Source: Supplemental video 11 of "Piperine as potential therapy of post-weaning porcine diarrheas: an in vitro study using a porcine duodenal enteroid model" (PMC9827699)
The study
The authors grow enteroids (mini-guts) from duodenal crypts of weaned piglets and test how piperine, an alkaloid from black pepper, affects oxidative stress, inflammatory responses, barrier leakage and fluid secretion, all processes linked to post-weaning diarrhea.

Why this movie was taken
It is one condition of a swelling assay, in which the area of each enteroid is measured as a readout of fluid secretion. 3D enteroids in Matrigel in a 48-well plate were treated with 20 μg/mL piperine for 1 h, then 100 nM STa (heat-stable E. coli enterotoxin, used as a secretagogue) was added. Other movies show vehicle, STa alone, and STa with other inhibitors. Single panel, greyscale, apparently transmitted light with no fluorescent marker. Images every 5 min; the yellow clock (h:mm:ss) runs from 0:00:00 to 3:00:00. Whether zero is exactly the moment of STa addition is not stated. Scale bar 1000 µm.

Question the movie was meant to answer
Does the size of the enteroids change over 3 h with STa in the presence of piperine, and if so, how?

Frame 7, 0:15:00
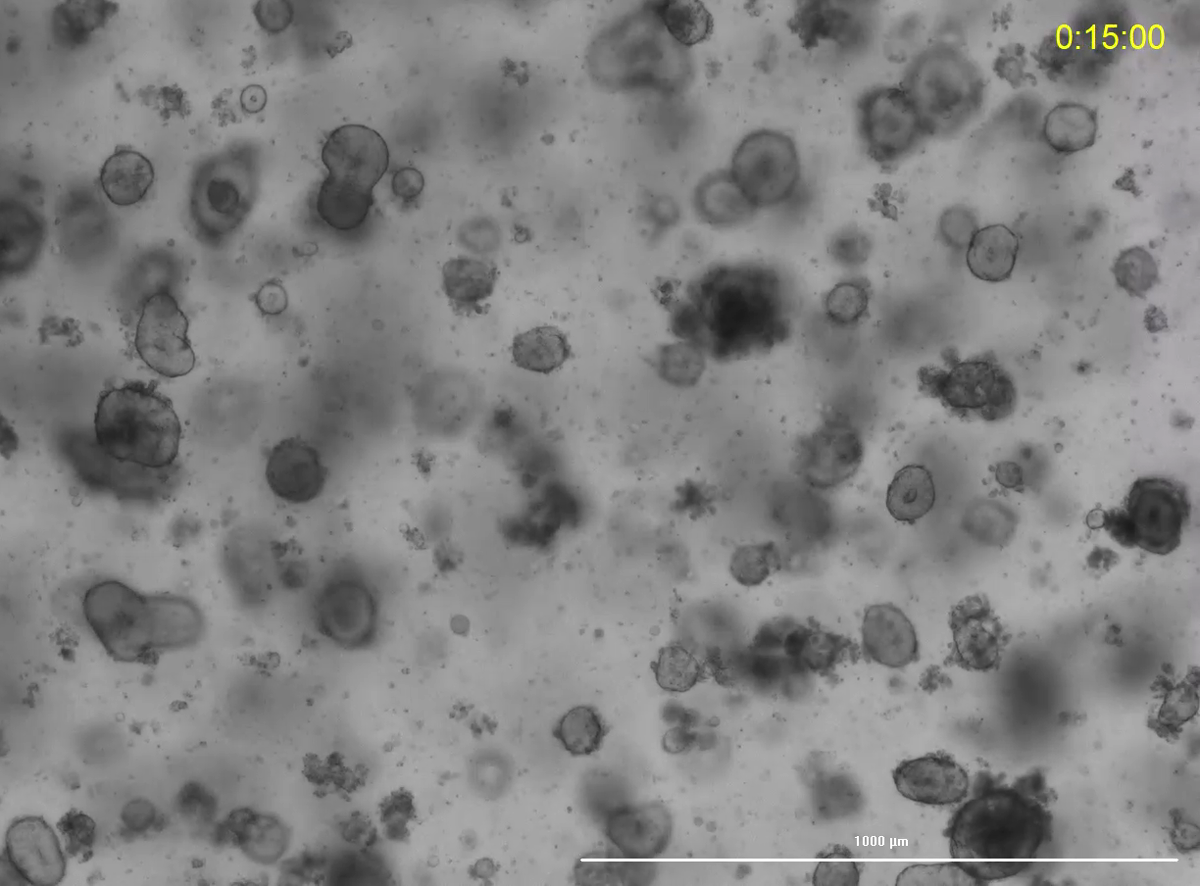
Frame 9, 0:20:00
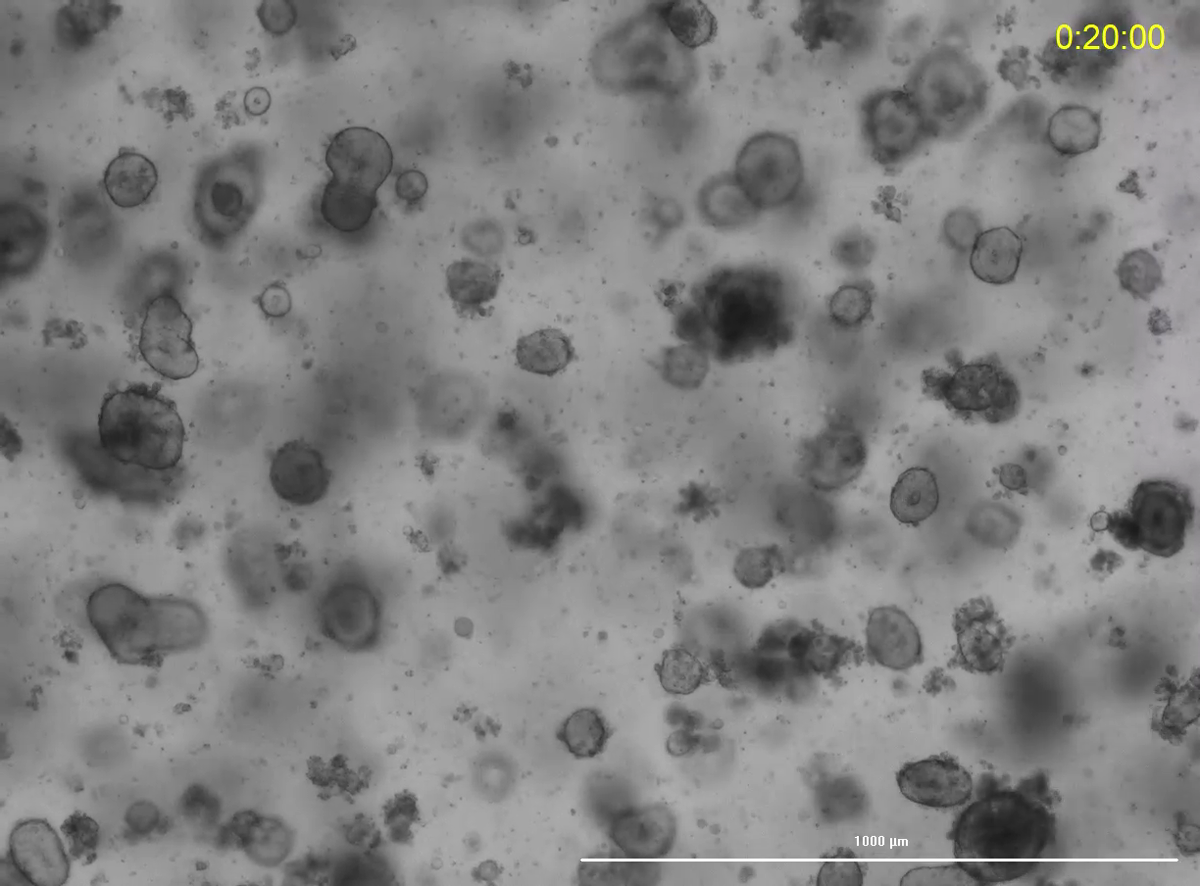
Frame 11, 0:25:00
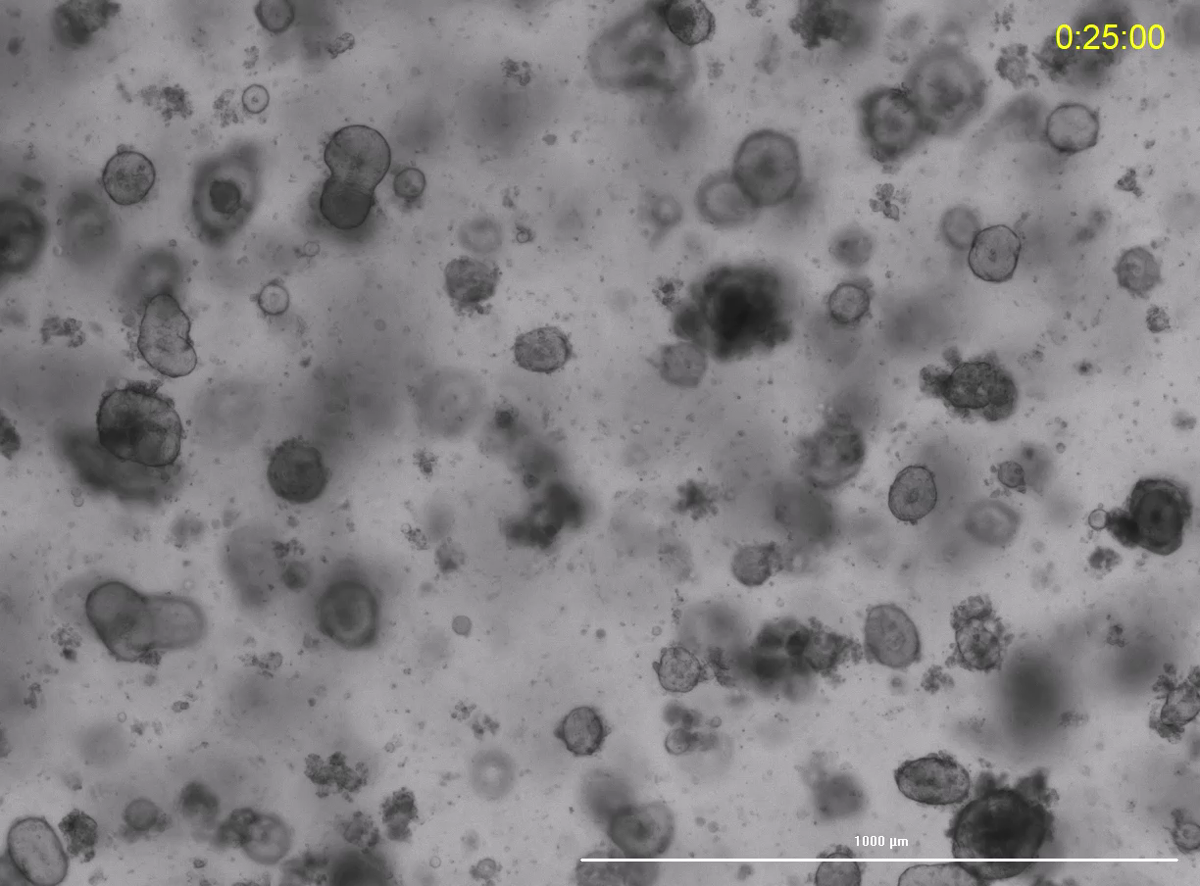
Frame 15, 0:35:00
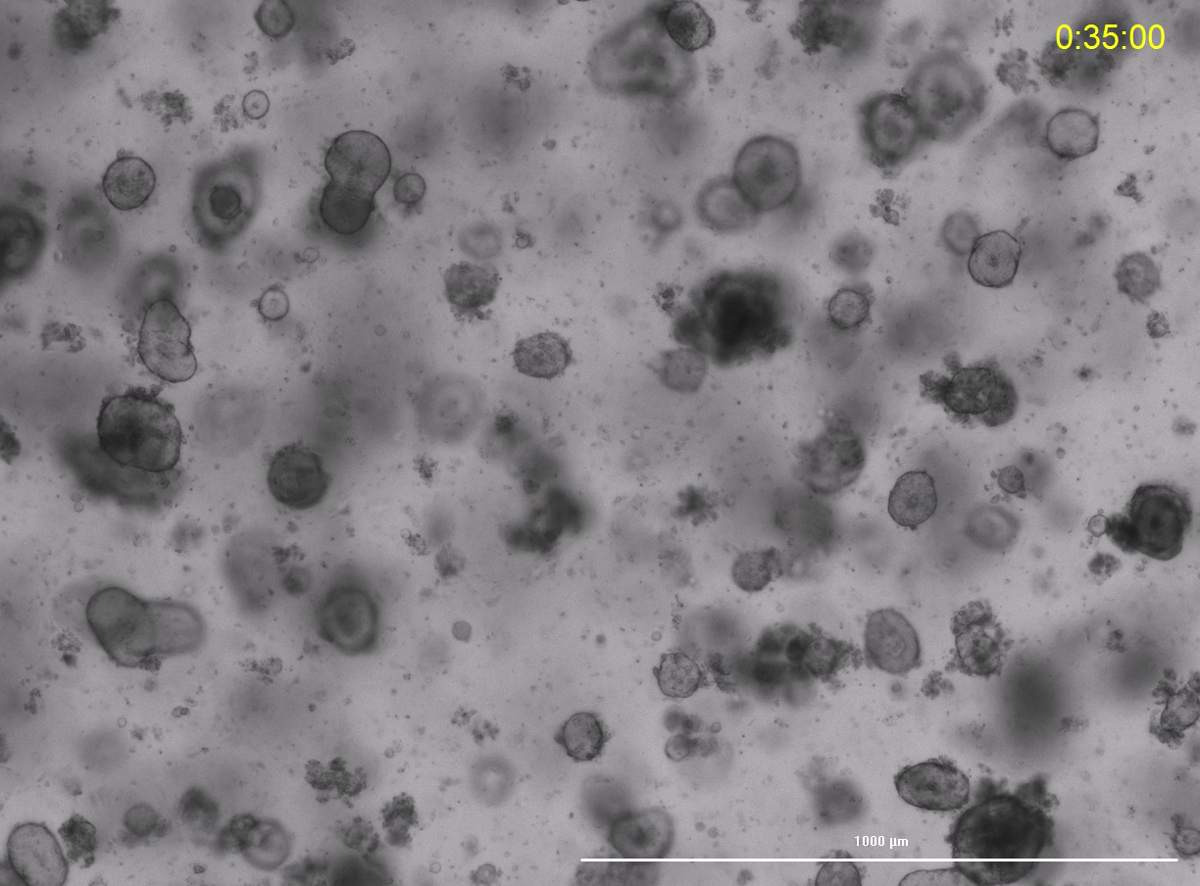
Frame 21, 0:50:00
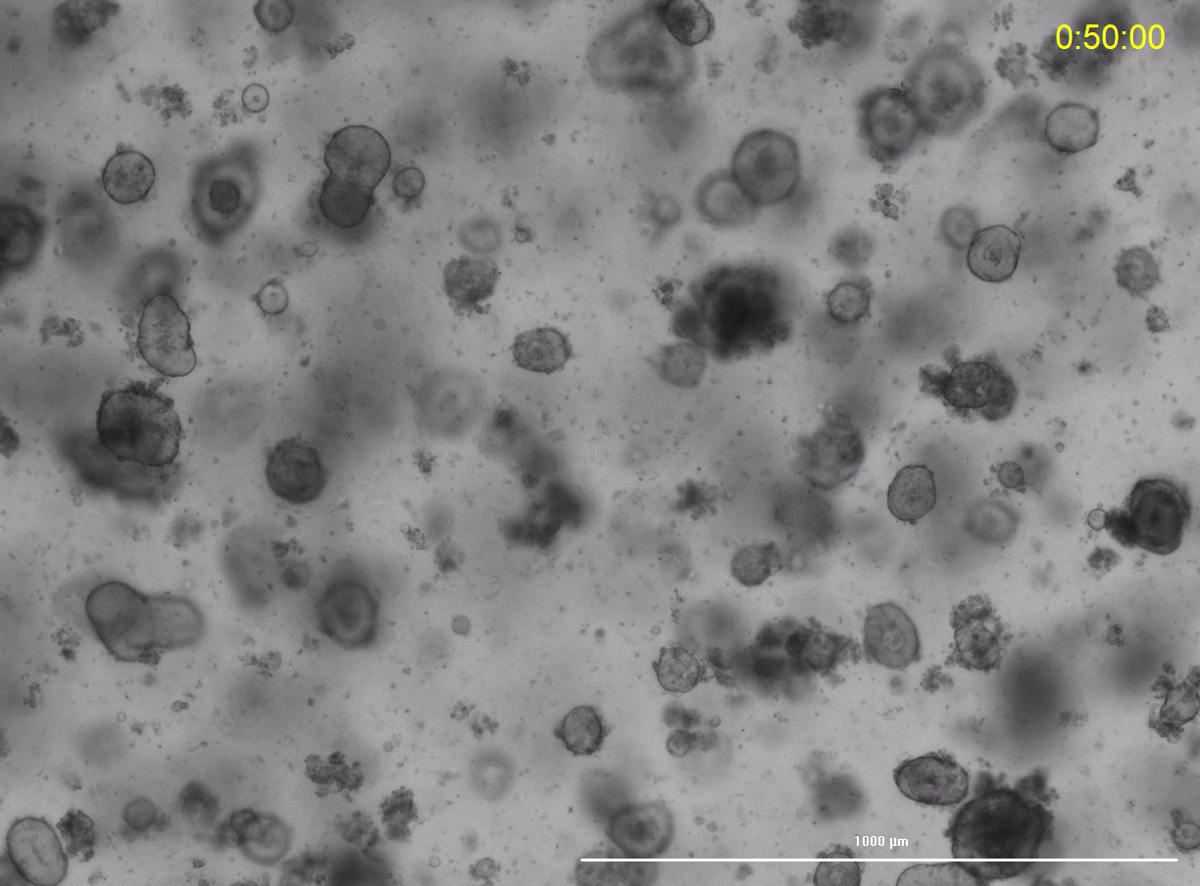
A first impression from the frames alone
Luminal plug loosens into pale, nested contours before the outer wall enlarges. The compact dark plug is plain at the start, weaker at 0:15 and 0:20, and nearly gone by 0:25. Concentric inner contours then become distinct by about 1:35 and persist. The outline barely moves during the early fading and is only about 8–9% larger in area by 1:35, so interior and outline change on different schedules. Inference: packed mucus or shed cells may hydrate or decondense, perhaps from a little fluid or bicarbonate entry, or apical surfaces may part. An area assay would miss this, so a weak STa response could survive under piperine. Dense cores elsewhere stay dark, which argues against a general focus change. Tilt or vertical drift of this cyst remains possible, and image texture changes near 0:25.

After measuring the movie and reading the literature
Some piperine-treated mini-guts still open their lumen
In one movie of piglet mini-guts given a diarrhoea toxin plus piperine, 3 of 12 scored mini-guts opened a small inner cavity over 1-2 hours while their outer size grew no more than that of some untreated ones, so a size-only test could miss such a change; whether the toxin caused it is not tested.

What cannot be tested comes first: there is no piperine-alone movie, no stack, no stain, and one movie per condition. So the cause of what follows is inferred.

The first reader saw a dark plug fade and nested contours appear in one cyst before its outline grew. Most of this is in the pixels. In the roughly 83 um cyst, core contrast drops from 0.24 to 0.18 by 0:20, 0.15 by 0:25 and 0.09 by 1:35. The plug is not nearly gone by 0:25; clumps stay to the end inside a smooth-edged cavity of about 30-34 by 44 um. Outer area stays within 2% for 50 minutes, is up 7-9% at 1:35 and 12% at 3:00.

The image step near 0:25 is not the cause: a quarter of the contrast is lost before it, and five vehicle cores keep 94-110% of theirs over the same early interval. Two other cysts open cavities too, making 3 of 12 scored. But in one of them the core first darkens while the outline grows, so the order seen in the target is not a rule. One of five vehicle cores also fades slowly.

The simplest biology is an almost closed lumen opened by a little fluid. A cavity of 0.44 of the outer radius is about 9% of the volume, so the outline need grow only about 4-6%; early inside, late outside is mostly geometry. Mucus loosening and tilt remain possible.

Across movies, I scored opening in 0 of 12 vehicle, 7 of 8 STa (3 of them only probable), 3 of 12 STa+piperine and 4 of 4 forskolin+piperine enteroids. GlyH-101 gave 0 of 10, or 1 of 11 with one I had left out. I had seen the movies first, and 3 of 12 against 0 of 12 is not significant. Some vehicle outlines creep 6-16%, so outer area does not separate the target from vehicle.

The paper measured only enteroid area and plots STa+piperine near vehicle in Fig 7; the lumen in this assay is not reported. Lumen inflation and wall thinning in porcine enteroids are known, and lumen fraction is an established readout in human organoids. What is left is small: in this movie, 3 of 12 enteroids under STa+piperine open a lumen that an area readout would not flag. Membrane-dye stacks in all arms, including piperine alone, would decide whether this is a residual toxin response.

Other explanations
(a) Tilt or vertical drift bringing an existing lumen into the plane: about 13%. For: one plane; frame 1 blurred; 9 of 12 do not change. Against: edge contrast 0.20-0.23 for 3 h in A and C, an inner outline that widens, three separate cysts, 0 of 12 in vehicle. Not excluded without stacks.
(b) Mucus or shed-cell loosening without net fluid entry: about 10%. For: in A the core fades before the outline grows; clumps persist; one vehicle core also fades. Against: smooth inner wall and widening clear space. No mucin or dead-cell stain.
(c) Spontaneous opening, or a piperine or solvent effect unrelated to STa: about 5% for spontaneous (0 of 12 vehicle); the piperine/solvent version has no control and cannot be weighed, and it would still be lumen opening.
(d) Compression step near 0:25 as the whole cause: about 2%. Vehicle cores cross the same step unchanged, and the outline forms 40 min or more later.

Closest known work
Nearest, PMC8235647 (opened): porcine enteroids swell with guanylin and ETEC toxins, with the epithelium thinning as the spheroid inflates; outer surface area measured. Same species, pathway and lumen inflation. What is left as new: lumen opening in 3 of 12 enteroids under piperine at near-vehicle outer area.
PMC10937908 (opened): human rectal organoids, lumen over total area as a CFTR readout; small lumens open when secretion is restored. Same readout idea; differs in species, drug and toxin.
PMC11999871 (opened): PGE-driven lumen inflation in mouse organoids; related mechanics only.
PMC10572896 (abstract only): steady-state lumen area alongside swelling.
PMC9827699 (source, opened): area only. My searches found no paper on lumen opening under piperine.

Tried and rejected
Automatic inner-contour tracing jumped between clumps and wall, so lumen sizes are by eye. The gradient outline tracker jumped to the inner wall in two forskolin+piperine cysts and gave implausible GlyH traces; those are not used. Shuffled scoring was not truly blind: I chose the enteroids by hand after viewing the movies, and had seen A, B and C; strong responders were recognisable. I left out of the GlyH sample the one enteroid that had looked like an opener; its core contrast falls 0.120 to 0.049 by 1:35, so it is now counted as 1 of 11. One scored GlyH enteroid (item 29) shows faint inner rings and was scored no. Core contrast was tested as a stand-in for opening and rejected: it drops in A but rises in C, and one STa opener starts with a rise (0.077 to 0.129). A folder called other5 could not be viewed and was not used. STa+DIDS and the first vehicle movie were not opened (limit of five).

